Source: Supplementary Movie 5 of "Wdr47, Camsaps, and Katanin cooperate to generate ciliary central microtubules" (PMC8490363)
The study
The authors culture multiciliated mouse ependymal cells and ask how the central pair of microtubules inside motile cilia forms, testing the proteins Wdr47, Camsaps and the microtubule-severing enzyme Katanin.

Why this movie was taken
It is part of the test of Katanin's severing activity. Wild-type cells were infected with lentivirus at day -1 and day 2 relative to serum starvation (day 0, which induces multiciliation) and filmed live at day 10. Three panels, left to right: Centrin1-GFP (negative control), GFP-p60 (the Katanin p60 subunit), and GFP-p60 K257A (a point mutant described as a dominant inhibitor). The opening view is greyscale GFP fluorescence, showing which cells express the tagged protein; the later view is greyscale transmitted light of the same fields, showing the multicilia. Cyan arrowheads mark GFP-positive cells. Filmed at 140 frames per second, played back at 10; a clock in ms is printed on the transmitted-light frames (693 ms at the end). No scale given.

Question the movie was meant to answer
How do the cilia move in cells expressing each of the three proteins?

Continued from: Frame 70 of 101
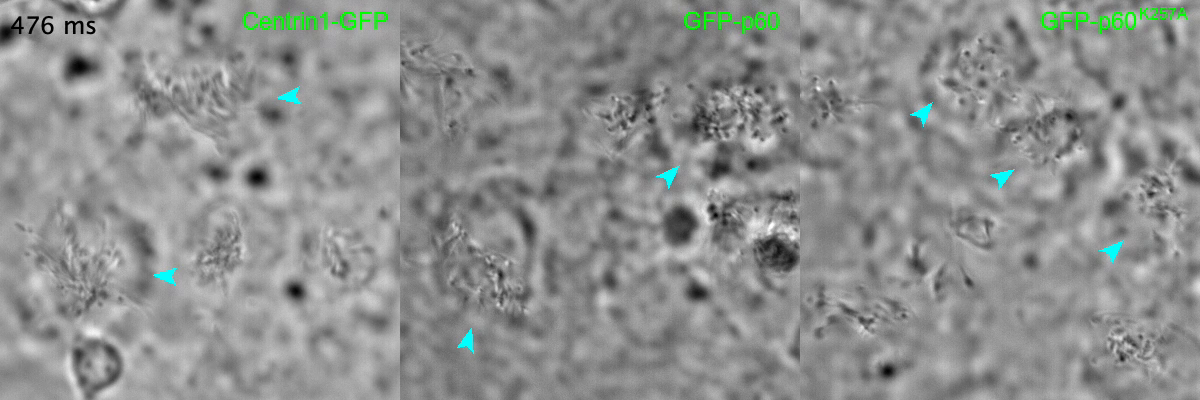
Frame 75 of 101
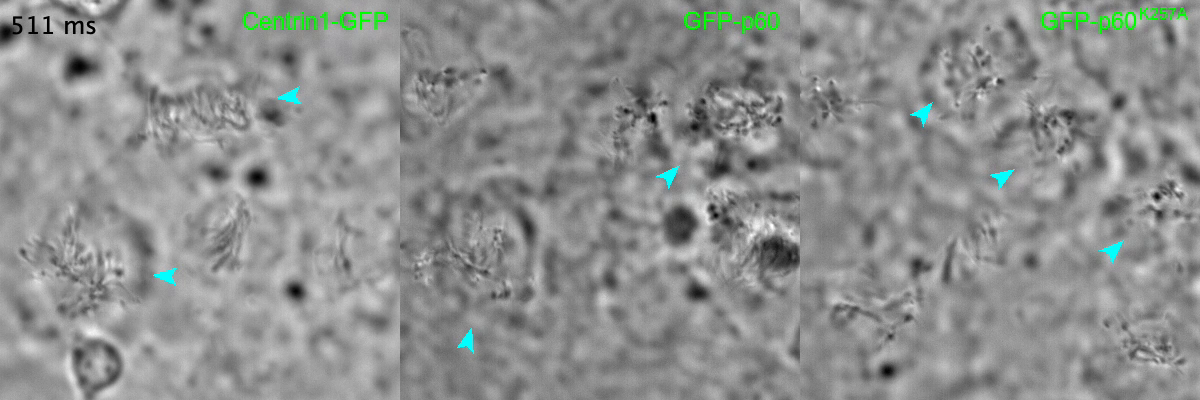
The control cilia bend visibly as they reverse, which suggests a bend travelling along each axoneme as dyneins on opposite sides take turns. In the upper Centrin1-GFP tuft, several slanted shafts arch into hooks by 483-490 ms, then the tuft steepens into its comb by 504-511 ms. That is about 50 ms after the last comb formed, so the 20-per-second rhythm holds. The slower unmarked neighbour stays dotted to 497 ms and lies as a parallel sheaf by 511 ms, 84-91 ms after its last sweep and again close to its usual tempo.

The sparse unmarked tuft among the K257A cells opens its outline at 504-511 ms, on schedule. The lower p60 cilia shift from a slanting band to an uneven fan; that band recurred about 70 ms after 406 ms, roughly supporting their slower rhythm. The upper p60 tuft keeps its dots and short segments, and its edge cilium turns back near 504 ms. The upper and middle K257A rings contract into lopsided clusters. The upper tuft's circling tip travels from the bottom of its loop up the far flank by 511 ms, so individual rotation continues while the tuft as a whole looks poorly aligned.

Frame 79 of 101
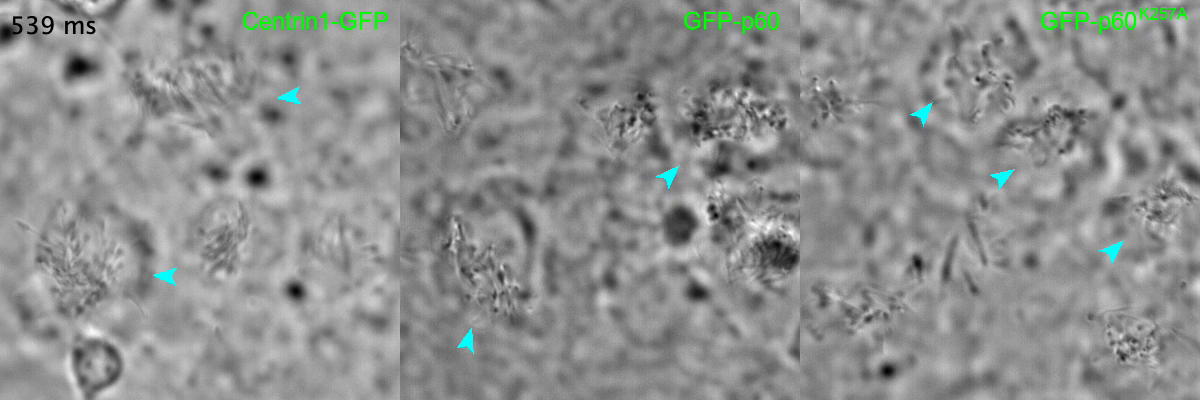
The control cilia swing through another shared stroke, the dyneins of each cell probably switching sides nearly together. The upper Centrin1-GFP tuft tilts out of its comb by 518-525 ms and lies in long, curved, slanted shafts by 532-539 ms, about 50-60 ms after its last slant began. Its unmarked neighbour holds its parallel sheaf through 532 ms and starts breaking into short segments at 539 ms, roughly 90 ms after its last rise, so the two cells still run at different tempos.

The lower p60 cilia gather from an uneven fan into the slanting band of curved shafts by 532-539 ms. That band was seen near 406 and 476 ms, so the recurrence strengthens the case for a partly coordinated beat of about 15 per second. The upper p60 edge cilium slides back along its line, and the unmarked tuft at the far left of that group splays into long shafts. The upper K257A tip closes another lap near 518 ms and is on the first flank of the next by 539 ms, still turning the same way. The middle K257A tuft spreads into a broad, uneven band, moving without clear alignment.

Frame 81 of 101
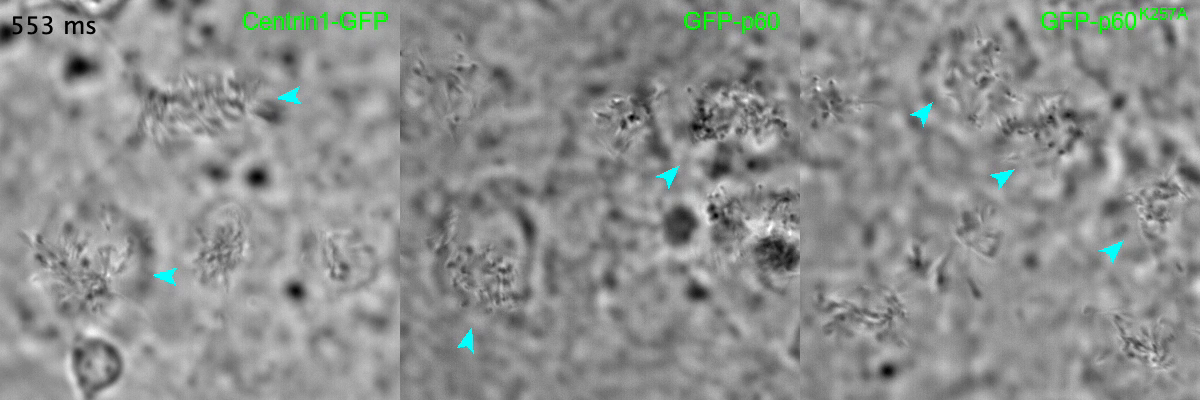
The control cilia reverse again, probably as their dyneins hand activity to the opposite side of each axoneme. The upper Centrin1-GFP tuft shortens its long slant through 546 ms and forms a comb by 553 ms, 40-50 ms after the last one, so it still beats about 20 times per second. The slower unmarked neighbour has broken up into dots, while the unmarked tuft beside it turns a long thin shaft into a short, curved bundle within 7 ms. The lower Centrin1-GFP cilia splay into an open fan.

The lower p60 band loosens into dots by 553 ms, as the earlier band did just after 406 ms; a repeated order of postures supports a partly shared stroke. The edge cilium of the upper p60 tuft arrives at one end of its line. Among the K257A cells, the sparse unmarked tuft starts closing its outline on schedule and the lower-right unmarked ring opens into leaning shafts. The upper K257A tip moves down one flank of its loop toward the bottom, and the marked middle tuft contracts into a dotted cluster without clear alignment.

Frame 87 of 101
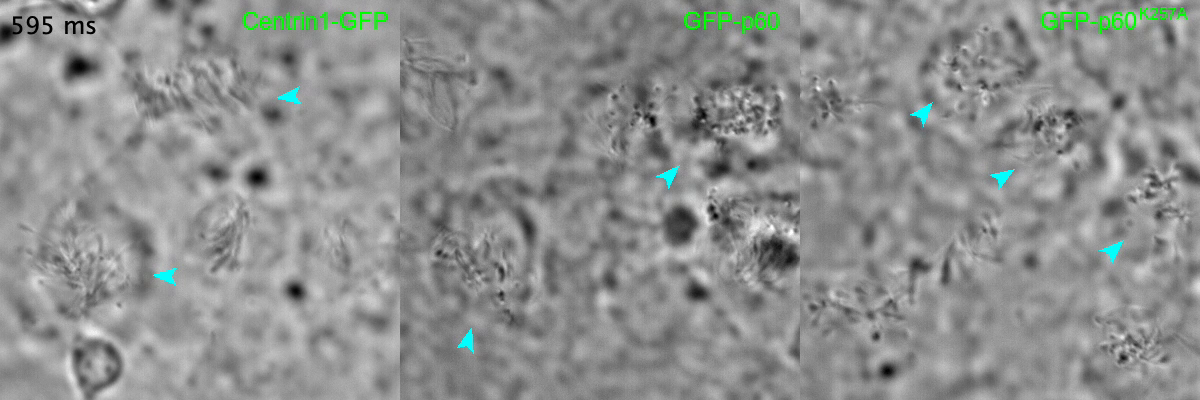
The control cilia begin another power or recovery sweep together, probably as dyneins on one side of each axoneme hand over to the other. The upper Centrin1-GFP tuft holds its comb to about 574 ms, then leans into long slanted shafts by 581-595 ms, about 50 ms after its last slant began. Its slower unmarked neighbour stays dotted to 581 ms, lengthens at 588 ms and forms a parallel sheaf by 595 ms, 84 ms after the last one.

The sparse unmarked tuft among the K257A cells also reopens its outline by 588-595 ms, on schedule. The lower p60 cilia pass from dots through curved shafts back to a slanting band at 588-595 ms. Following the bands near 406, 476 and 535 ms, this fourth recurrence makes a partly shared, roughly 15-per-second beat fairly secure. The upper p60 edge cilium crosses its line from one end to the other, as in a planar stroke. The upper K257A tip instead goes along the bottom of its loop at 560 ms and climbs back to its start by about 595 ms. The middle K257A tuft tightens into a ring-like cluster, in which no one path stands out.

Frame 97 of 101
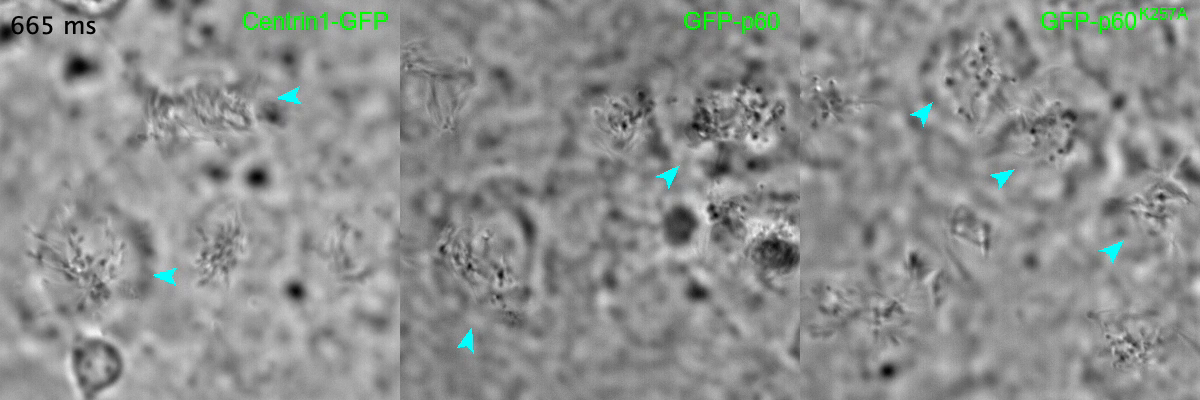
The control cilia complete a full coordinated cycle, probably as dyneins on opposite sides of each axoneme alternate. The upper Centrin1-GFP tuft goes from slant to comb by 609-616 ms, leans again by 630-651 ms and is back in its comb at 665 ms, 50-56 ms per cycle, so its rhythm has barely drifted. The slower unmarked neighbour keeps its parallel sheaf to 616 ms and breaks into dots by 644 ms, about 11-12 beats per second as before.

The lower p60 cilia pass from their band through long curved shafts and an uneven spread, then regain a similar slanting band at 665 ms, about 70 ms later. The far-left unmarked tuft in that group also bunches and reopens its shafts in about 70 ms. The upper p60 edge cilium leaves one end of its line, reverses near 637 ms and heads back. The upper K257A tip makes most of another lap, from the start of its loop near 602 ms round to the far flank by 665 ms, and a right-hand tip also circles the same way. Among the K257A cells, the sparse unmarked outline closes by 644 ms. Thus p60 cilia reverse, whereas at least some K257A cilia rotate.

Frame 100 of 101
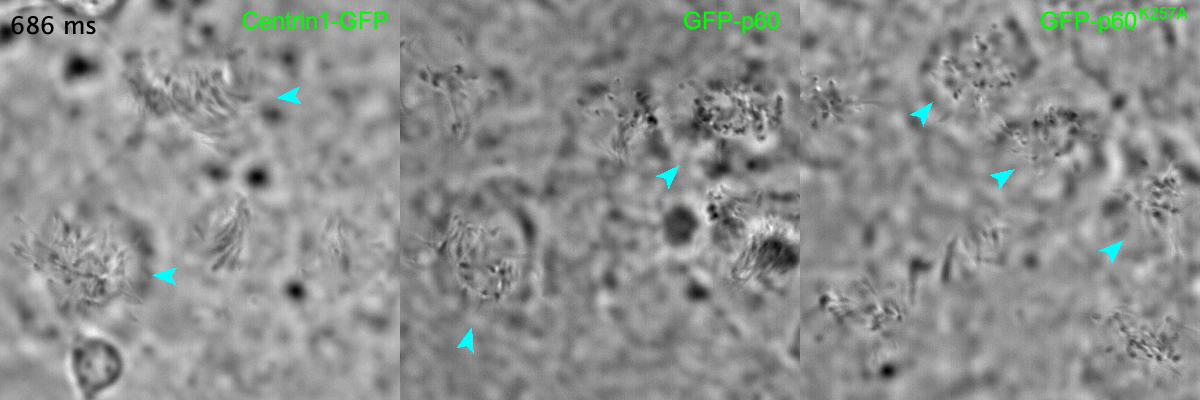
The control cilia start one more shared stroke, probably as active dyneins switch sides in each axoneme. The upper Centrin1-GFP tuft holds its comb to 672 ms, tilts at 679 ms and lies in long, curved shafts by 686 ms, about 50-56 ms after its last slant began. Its unmarked neighbour lengthens from dots into a parallel sheaf, about 90 ms after the last one, so 11-12 beats per second describes it better than exactly 12.

The lower p60 band loosens into curved shafts and dots, as it did after earlier bands, so this cell keeps a partly shared beat. The upper p60 edge cilium nears the far end of its line, and the upper K257A tip closes an eighth lap by about 686 ms. Beside the K257A cells, the sparse unmarked outline reopens into shafts and the lower-right unmarked tuft spreads into a leaning band. Over the whole movie, expressing cells stay motile. The p60 tufts beat back and forth, repeating at least as closely as the looser Centrin1-GFP tuft, while tips in two K257A cells circle one way. Disturbed central pairs could explain the circling, but the axonemes are not seen here.

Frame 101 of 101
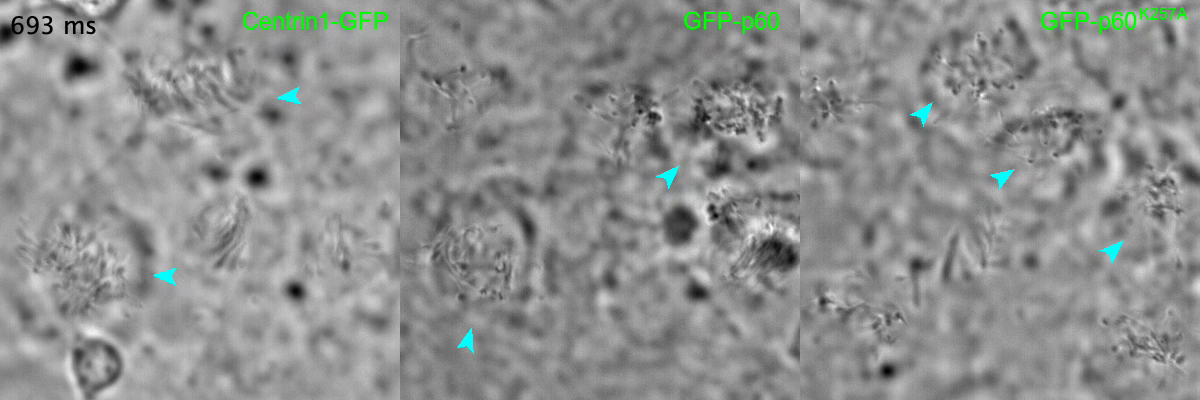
The control cilia are caught partway through a shared stroke, with the dyneins of each cell probably still active on the same side of most axonemes. Over these 7 ms the upper Centrin1-GFP cilia stay in their slant, and the unmarked neighbour keeps its parallel sheaf but bows it into a smoother arc, as expected if a bend is moving along the shafts.

The lower p60 cilia change from mixed shafts and dots to a loose, round outline of short segments; this shape is made by many cilia, so it does not show rotation. The edge cilium of the upper p60 tuft is at one end of its line. The upper K257A tip moves past the start of its loop into another lap, while the middle K257A tuft flattens somewhat into a band of short segments, so its alignment may be weak but not absent. Beside it, the sparse unmarked cilia stay open as separate shafts.

The movie therefore ends with motile cilia in all three groups, reversing in the control and p60 cells and circling in at least two of the three K257A cells. It cannot show whether their central pairs are missing.

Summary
Ependymal cells move cerebrospinal fluid with tufts of motile cilia; dyneins slide the outer doublets of each axoneme, and the central pair helps keep the bend roughly planar. The opening view showed Centrin1-GFP in patches of puncta, probably basal bodies, with GFP-p60 and K257A mainly cytoplasmic. From 0 to 693 ms, cilia were moving in all three groups. The upper Centrin1-GFP tuft alternated between a comb (210, 406, 665 ms) and a shared slant (539, 693 ms) about 19 times per second. An unmarked control neighbour flattened and rose about 11-12 times per second. The lower p60 tuft repeated a slanting band near 406, 476, 535, 590 and 665 ms, about 15 times per second. The upper p60 tuft stayed dotted, but two of its cilia slid back and forth along fixed lines 10-11 times per second. In the upper K257A tuft a tip circled one loop about eight times, always clockwise as viewed, about 12 times per second. A tip in the right-hand K257A tuft circled the same way about 9 times per second.

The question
The movie answers this largely. Centrin1-GFP cilia beat back and forth, tightly together in one tuft and more loosely in the other (frames 32, 60, 79 and 101). GFP-p60 cilia also reversed: one tuft partly shared a stroke, and standing cilia in the other retraced straight paths. K257A cilia moved, but tips in two of three cells rotated; no single path stood out in the middle cell. This matches the rotatory beat of mouse cilia that have lost their central pair (PMC12979858), and the Wdr47-null cells of this study circle in the same sense. Dots alone are a poor guide, because both upright planar cilia and rotating ones look dotted. One unmarked tuft beside the K257A cells also favoured clockwise turning although it shared a 16-per-second beat, so a directional bias in a crowded tuft is weaker evidence than a followed loop. With two or three marked cells per group, the movie cannot give the share of rotating cilia or reveal central-pair loss.

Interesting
First, active p60 left strokes reversing while K257A cilia rotated, although the brighter p60 cell held far more GFP-p60 than the dimmer one. Katanin is thought to cut seeds for the central pair from peripheral microtubules (PMC12147715), and p60 works as a hexamer (PMC5668312), so K257A might poison the cell's own p60. Confidence is moderate for the motion and low for the cause; following tips in many cells, then electron microscopy of central pairs in the same cells, would test it.

Second, neighbouring control-group cells kept different tempos, about 19 and 11.4 beats per second, for nearly 700 ms. I am fairly confident of the difference but not its cause; maturity, cilia number or Centrin1-GFP expression could contribute. Kymographs from uninfected cells, then staining for cilia number and maturity markers, could separate these.

Third, K257A fluorescence was concentrated on one side of the middle cell, overlapping its tuft. The mutant might accumulate on microtubules or near basal bodies that it cannot process. Confidence is low, because cell thickness could brighten that side. Confocal imaging with basal-body and microtubule markers, compared with wild-type p60 at matched expression, would test it.

